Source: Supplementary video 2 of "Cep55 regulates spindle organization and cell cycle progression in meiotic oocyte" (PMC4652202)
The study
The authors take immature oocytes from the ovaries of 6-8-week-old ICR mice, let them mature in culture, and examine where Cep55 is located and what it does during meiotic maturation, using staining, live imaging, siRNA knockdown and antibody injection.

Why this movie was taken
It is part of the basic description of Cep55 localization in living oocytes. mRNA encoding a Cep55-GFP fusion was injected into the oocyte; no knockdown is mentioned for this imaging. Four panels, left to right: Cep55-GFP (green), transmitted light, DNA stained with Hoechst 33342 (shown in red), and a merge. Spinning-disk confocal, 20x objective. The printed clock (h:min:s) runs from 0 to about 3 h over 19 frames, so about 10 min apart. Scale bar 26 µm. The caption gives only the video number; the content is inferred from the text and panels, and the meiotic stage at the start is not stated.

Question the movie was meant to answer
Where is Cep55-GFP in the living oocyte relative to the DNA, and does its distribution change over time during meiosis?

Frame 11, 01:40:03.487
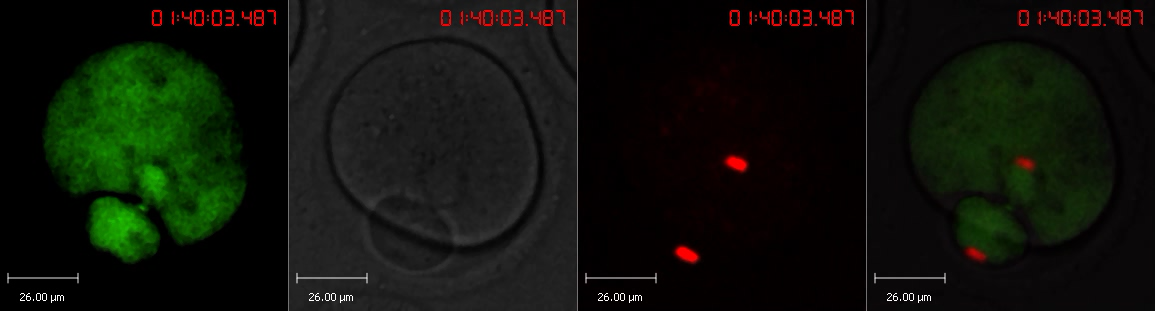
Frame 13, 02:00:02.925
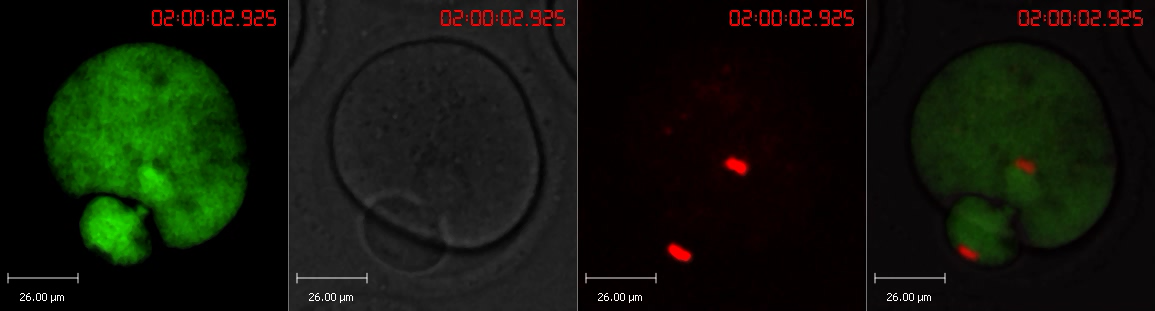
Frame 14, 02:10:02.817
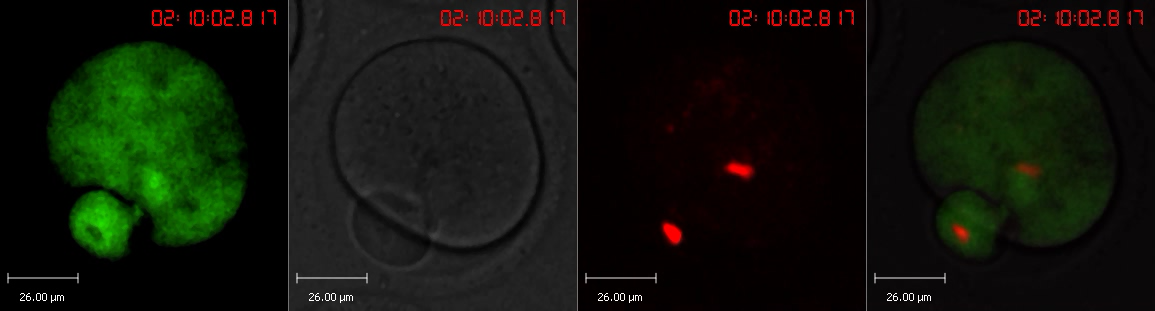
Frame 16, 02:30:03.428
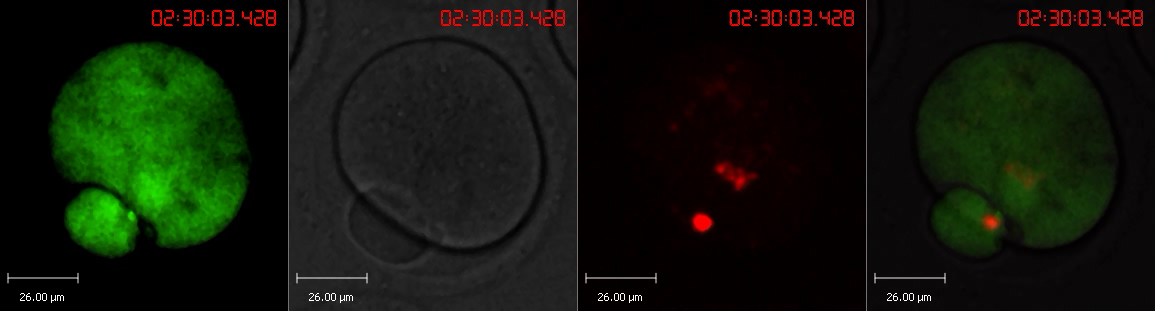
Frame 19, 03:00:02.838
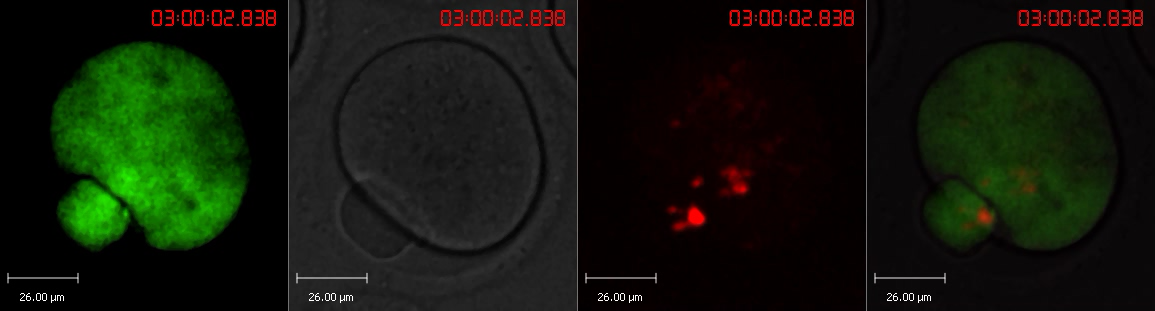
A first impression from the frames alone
Polar body chromosomes appear to dock beside the Cep55-GFP midbody-like spot and stay there. Seen in frames: after crossing the polar body, the chromosomes stop close to the Cep55-GFP knob (roughly 6 µm at 2:20). The main mass then stays about 3 µm from the rim spot, in projection, from 2:30 to 3:00. The spot is brightest at 2:30, just after they arrive. The notes treat the chromosome movement and the spot as separate events. Inference: leftover bridge microtubules or an actin structure at the bridge could capture or reel in the chromosomes, or both could be carried to the contact zone by the same flow. Chromatin held next to an unclosed bridge might delay abscission. Chance overlap along z is a real alternative, because only one plane is shown.

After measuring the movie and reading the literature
Polar body chromosomes come to rest near midbody
In one of two filmed mouse oocytes, the chromosomes thrown into the first polar body moved back through it and lay for about 40 minutes beside a bright Cep55 spot that is probably the midbody, but the tests that could be run do not show that they are attached to it.

Tests first. Attachment to the midbody needs depth, a tubulin or actin label, drug treatment and more oocytes; none can be had from these files. The one test possible, whether the chromosomes follow the spot better than the polar body as a whole, did not favour the spot (rms 0.68 against 0.52 µm over four frames). The event is seen in 1 of 2 oocytes.

What is seen is nevertheless clear. At the end of meiosis I, half the oocyte's chromosomes are pushed into a small polar body and start at its far edge. From 1:30 to 2:00 the compact mass lies about 20-21 µm from a small Cep55-GFP knob at the contact with the oocyte. By 2:20 it is 5.4 µm away, and from 2:30 to 3:00 it is 3.3-4.3 µm away, its edge nearly touching the spot. Threshold choice does not change this, and the DNA does most of the moving. The first reader's observation is right.

The crossing looks like movement inside the cell. The DNA is as sharp in transit as before and at 2:10 leaves a matching hole in the green cytoplasm. The polar body shifts by about 6 µm at that time. Rolling of a still-attached polar body cannot bring points 21 µm apart to 4 µm in one plane; rolling after abscission is less likely but not excluded.

Docking is not shown. The chromosomes rest on the oocyte-facing side, where the spot also is. Only 4-6% of the polar body section is as close, but that test was picked afterwards in one cell. The mass loosens, and by 3:00 a piece lies 11.5 µm from the spot. Spot brightness does not follow arrival: a probable earlier form was as bright at 1:20. In Supplementary video 1 the spot is brightest with DNA 17-18 µm away. There the distance falls to 10.4 µm by 3:00, through movement of both, without contact. That movie stops about 80 min after furrowing, so it is a weak negative.

Delayed abscission is untested. A persisting midbody remnant is normal in mouse oocytes (PMC10654508), and Cep55 antibody did not change extrusion rate.

The paper reports only transient midbody Cep55 and shows this oocyte at 0:00 and 1:40, before the movement; Figs 4-6 do not bear on it. Ten searches found no report of the return, though it may go unmentioned in films or closed literature. Verdict: a real, modest, single-oocyte observation; midbody capture about 12%. Z-stacks with tubulin and membrane labels in several oocytes, past 3 h from furrowing, would settle it.

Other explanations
1. Specific capture or reeling-in by midbody microtubules or actin (about 12%; 1 of 2 oocytes at most). For: direction of travel; edge gap 0-0.7 µm in frames 16-19. Against: the co-movement test does not favour the spot over the PB as a whole; a piece leaves to 11.5 µm; not seen in video 1. Needs tubulin/actin label and drug tests: cannot be run.

2. The PB rolls or is displaced, carrying cortical DNA round (about 20%). For: PB centroid moves about 6 µm and its outline changes in frames 13-15. Against: if PB and spot are joined, rigid rolling cannot take two points from 21 to about 4 µm apart in one plane; if already cut free, DNA going over the top would be about 8 µm out of plane in frame 14 (my calculation), yet it is sharp and leaves a green hole. May contribute.

3. Chance overlap along z (about 13%). Against: both are sharp at the same plane setting. For: single plane, 20x, axial resolution not stated; green deficit at the DNA is slight in frames 16-19 (0.85-0.93). Needs z-stacks: cannot be run.

4. Chromatin at the bridge delays abscission: no evidence either way. A persisting midbody remnant between egg and PB is normal (PMC10654508).

5. Spot brightens because DNA arrives: disfavoured. In video 1 the spot is brightest (2.3-2.8 x oocyte, 2:00-2:30) with DNA 17-18 µm away and dims as they approach.

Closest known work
Nearest: PMC10654508 (passages opened), mouse oocyte meiotic midbody. Same: CEP55 at the midbody ring; an MKLP1 spot persisting between egg and PB into metaphase II. Differs: in the passages read, PB DNA is only a landmark ("always appears outward"); no return toward the midbody is described. Left as new: the return of PB1 chromosomes to the midbody side, in one oocyte.

PMC8448345 (passages opened): Ran/Cdc42-dependent attraction of DNA clusters to polarized cortex, and flow reversal, in meiosis II. Same: chromatin moved relative to cortex. Differs: anaphase II clusters in the egg, not PB1 chromosomes after extrusion.

PMC7760350 (passages opened): ascidian midbody remnant tethers polar bodies, may attract a spindle pole. Differs: egg spindle, other animal.

PMC4855533 and PMC8699595 (abstracts only): trapped bridge chromatin delays abscission in somatic cells; no chromatin is seen in the bridge here.

PMC3179692 and PMC3690527 (keyword searches returned no match; not read further).

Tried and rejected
Repeated frames: none. Threshold artefact: rejected. Spot moving to the DNA rather than the reverse: rejected for the main movie. DNA leaving focus in transit: disfavoured by edge sharpness. Spot brightening as a consequence of arrival: disfavoured by video 1. Tether specific to the spot: co-movement test did not support it. Rigid rolling of a still-attached PB: rejected by the distance change; rolling after abscission only disfavoured. Video 1 as a clean negative: rejected, it ends too early; of its 17.1 to 10.4 µm drop, spot movement alone would give 13.0 and DNA movement alone 14.9 µm. Ten searches found no description of this return.

